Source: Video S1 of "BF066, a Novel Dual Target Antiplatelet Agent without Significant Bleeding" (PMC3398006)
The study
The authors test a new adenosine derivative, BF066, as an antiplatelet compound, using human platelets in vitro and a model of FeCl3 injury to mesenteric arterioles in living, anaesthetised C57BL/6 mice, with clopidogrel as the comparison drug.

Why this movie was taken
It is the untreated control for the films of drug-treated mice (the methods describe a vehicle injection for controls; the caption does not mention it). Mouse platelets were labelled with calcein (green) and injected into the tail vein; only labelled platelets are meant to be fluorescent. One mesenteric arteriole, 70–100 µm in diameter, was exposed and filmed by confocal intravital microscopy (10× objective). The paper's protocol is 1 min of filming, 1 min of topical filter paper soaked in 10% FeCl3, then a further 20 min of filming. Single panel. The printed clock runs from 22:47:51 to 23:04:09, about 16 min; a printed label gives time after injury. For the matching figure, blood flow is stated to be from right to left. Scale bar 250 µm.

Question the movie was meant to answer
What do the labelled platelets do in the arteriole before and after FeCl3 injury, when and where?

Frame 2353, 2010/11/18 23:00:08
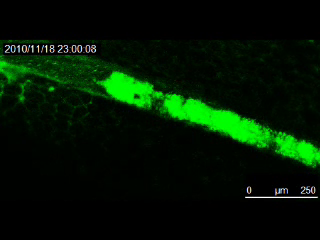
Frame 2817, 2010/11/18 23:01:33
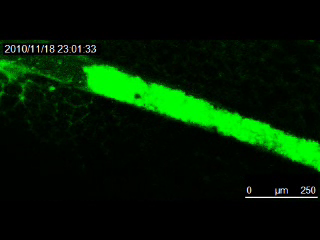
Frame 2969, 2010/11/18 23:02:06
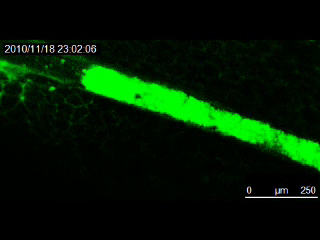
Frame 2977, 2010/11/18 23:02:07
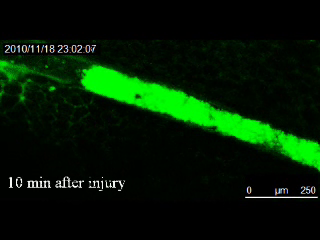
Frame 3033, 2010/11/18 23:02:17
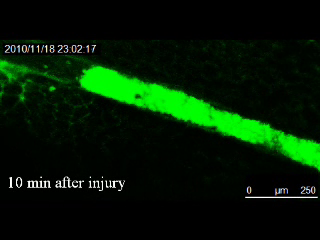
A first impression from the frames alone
Fused thrombi keep their separate identity: late seams reappear at the original joints. Seen: the cleft beside the boundary mass fills to a shallow notch by about 23:01:33 and nearly smooths out by 23:01:58. From about 23:02:36 a narrowing notch and seam is visible again and sharpens to 23:04:09, at what looks like the same place. A second faint seam lies where the small-cluster and middle masses had abutted at 22:59:58. The clot margin becomes scalloped, with one bulge per founding mass. Inference: each mass probably contracts around its own anchored centre, leaving weakly bonded late-joining platelets at the joints. This would make a nearly lumen-filling clot a chain of modules with predictable weak planes. Earlier notes saw the seams but not that they match the original joints.

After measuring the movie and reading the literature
Some old gaps reopen in a blocking clot
In one mouse arteriole, small platelet clots merged into a blocking clot, and at 2 of 5 former gaps (plus a small notch at the edge of a third) clear dark seams reappeared around the time flow was stopping; the cause is unknown.

Separate platelet thrombi in an untreated, FeCl3-injured mouse arteriole merge into a blocking clot. The first reader saw late seams at the original joints and inferred contraction of each mass around its own centre.

The decisive missing test weakens the claim. When five joints are chosen from early frames alone, only two, at 158 and 224-226 pixels, deepen clearly later; the other three do not stand out. The five-joint average exceeds chance (p=0.019) but not without the largest gap (p=0.14). Four of eight late minima lie near early joints (p=0.039) and four do not. A whole-axis correlation is not significant.

What survives is narrower. The image is stable in position, focus and brightness. The gaps at 158 and 226 filled and then darkened strongly at the same places. At the boundary mass, a rim notch closed and reopened exactly at the final closure line, though 40-50 µm from the centre of the original cleft. The reader's second seam, at 128, lies at its former joint but never fully disappeared. So of the reader's two seams, one reopened at the rim only and one persisted; the strongest reopening, at 226, was not mentioned.

Timing only loosely fits flow arrest. Downstream streaming gives way to persistent patterns from about frame 2850, but seam onsets range from 2563 to 3018, and two precede slowing.

The proposed mechanism fails its direct test at this resolution. Right-hand masses stay within half a pixel; left-hand ones shift mostly upstream; neither pattern converges on several centres, whereas a synthetic 3% contraction was detectable. One shoulder of the downstream front retracts about 45 µm, but other rows hardly do.

I favour, at about 45%, consolidation or loss of loosely held platelets from last-filled zones. Flow-arrest contraction of whole clots and of individual aggregates is known in vitro. Loss of haze from moving platelets could explain the seam at 128 and part of the others. Saturation, one colour, one plane and one vessel prevent a choice, and a brief dimming of the upper rims overlaps the notch's return. Contractility, causation by flow arrest and mechanical weakness of the seams are untested.

The paper mentions only a stable bulky thrombus, although Fig. 6A contains the notch and gap. Neither drug movie forms a fused clot, so repetition cannot be tested. The nearest opened paper is PMC9192180; what remains new is only that some filled gaps reopened in place in one live arteriole.

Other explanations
1. Reader's mechanism, each mass contracting round its own anchored centre: requires converging displacements. Tested and not found: right-hand masses move at most 0.5 px, left-hand ones one way, upstream; a synthetic 3% contraction was recovered in the expected direction, about 2 px at the ends. Sub-pixel or out-of-plane contraction remains possible. About 10%.
2. Optical unmasking: moving labelled platelets stop hazing gaps that never closed. FOR: lumen haze falls about 15-20 levels, enough for seam 128 (21 levels). AGAINST as sole cause: larger drops at 226 (75), 91 rim (59) and 158 (50). About 20%.
3. Ordinary local remodelling unrelated to the joints, chance coincidence: 4 of 8 late minima are not at joints and 209 also deepens. About 15%.
4. Focus or small axial movement: surrounding tissue is steady, but upper rims dim briefly at about frames 3000-3200, overlapping the 91-rim reopening. About 5%.
5. Local calcein loss or lysis: inseparable from platelet loss in one colour. About 5%.
Saturation near 250 hides faint seams inside the bodies and limits every specificity claim. Weak planes: no break at a seam was measured; untested.

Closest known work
Nearest: PMC9192180 (passages opened): after stopping flow over collagen-adherent platelet clots, total clot length and individual aggregates contract. Same: local consolidation inside a multi-aggregate clot after flow stops. Different: in vitro, thrombin inhibited, low shear, joints not mapped.
PMC7596481 (passages opened): occlusive clots shrink 4-8 µm/min, more on the downstream side; cites Muthard and Diamond 2012 (flow arrest speeds contraction 5-6-fold) and Ono 2008, neither opened by me. Different: in vitro, no seams.
PMC8445961 (passages opened): venous puncture thrombi are built of locally nucleated aggregates with spaces. Different: vein, fixed tissue, no closing and reopening.
Left as new: in one live arteriole, some filled gaps reopen at their former places.

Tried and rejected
Whole-axis correlations did not reach significance. Post hoc matching at p=0.0012 was replaced by an unselected test, which weakened the claim. My first reading that all seams darken together as flow stops was rejected by onset times. Minimum tracking hopped between the dim core and a spot near the lower margin and was dropped. One bulge per mass: upper edges are mostly flat, and rim dips at a non-joint (188) are 1-2 px, close to the 2-3 px joint notches. A displacement run failed on a software option and was redone; a -5.1 px value at s=146 was inconsistent between row bands and discarded.

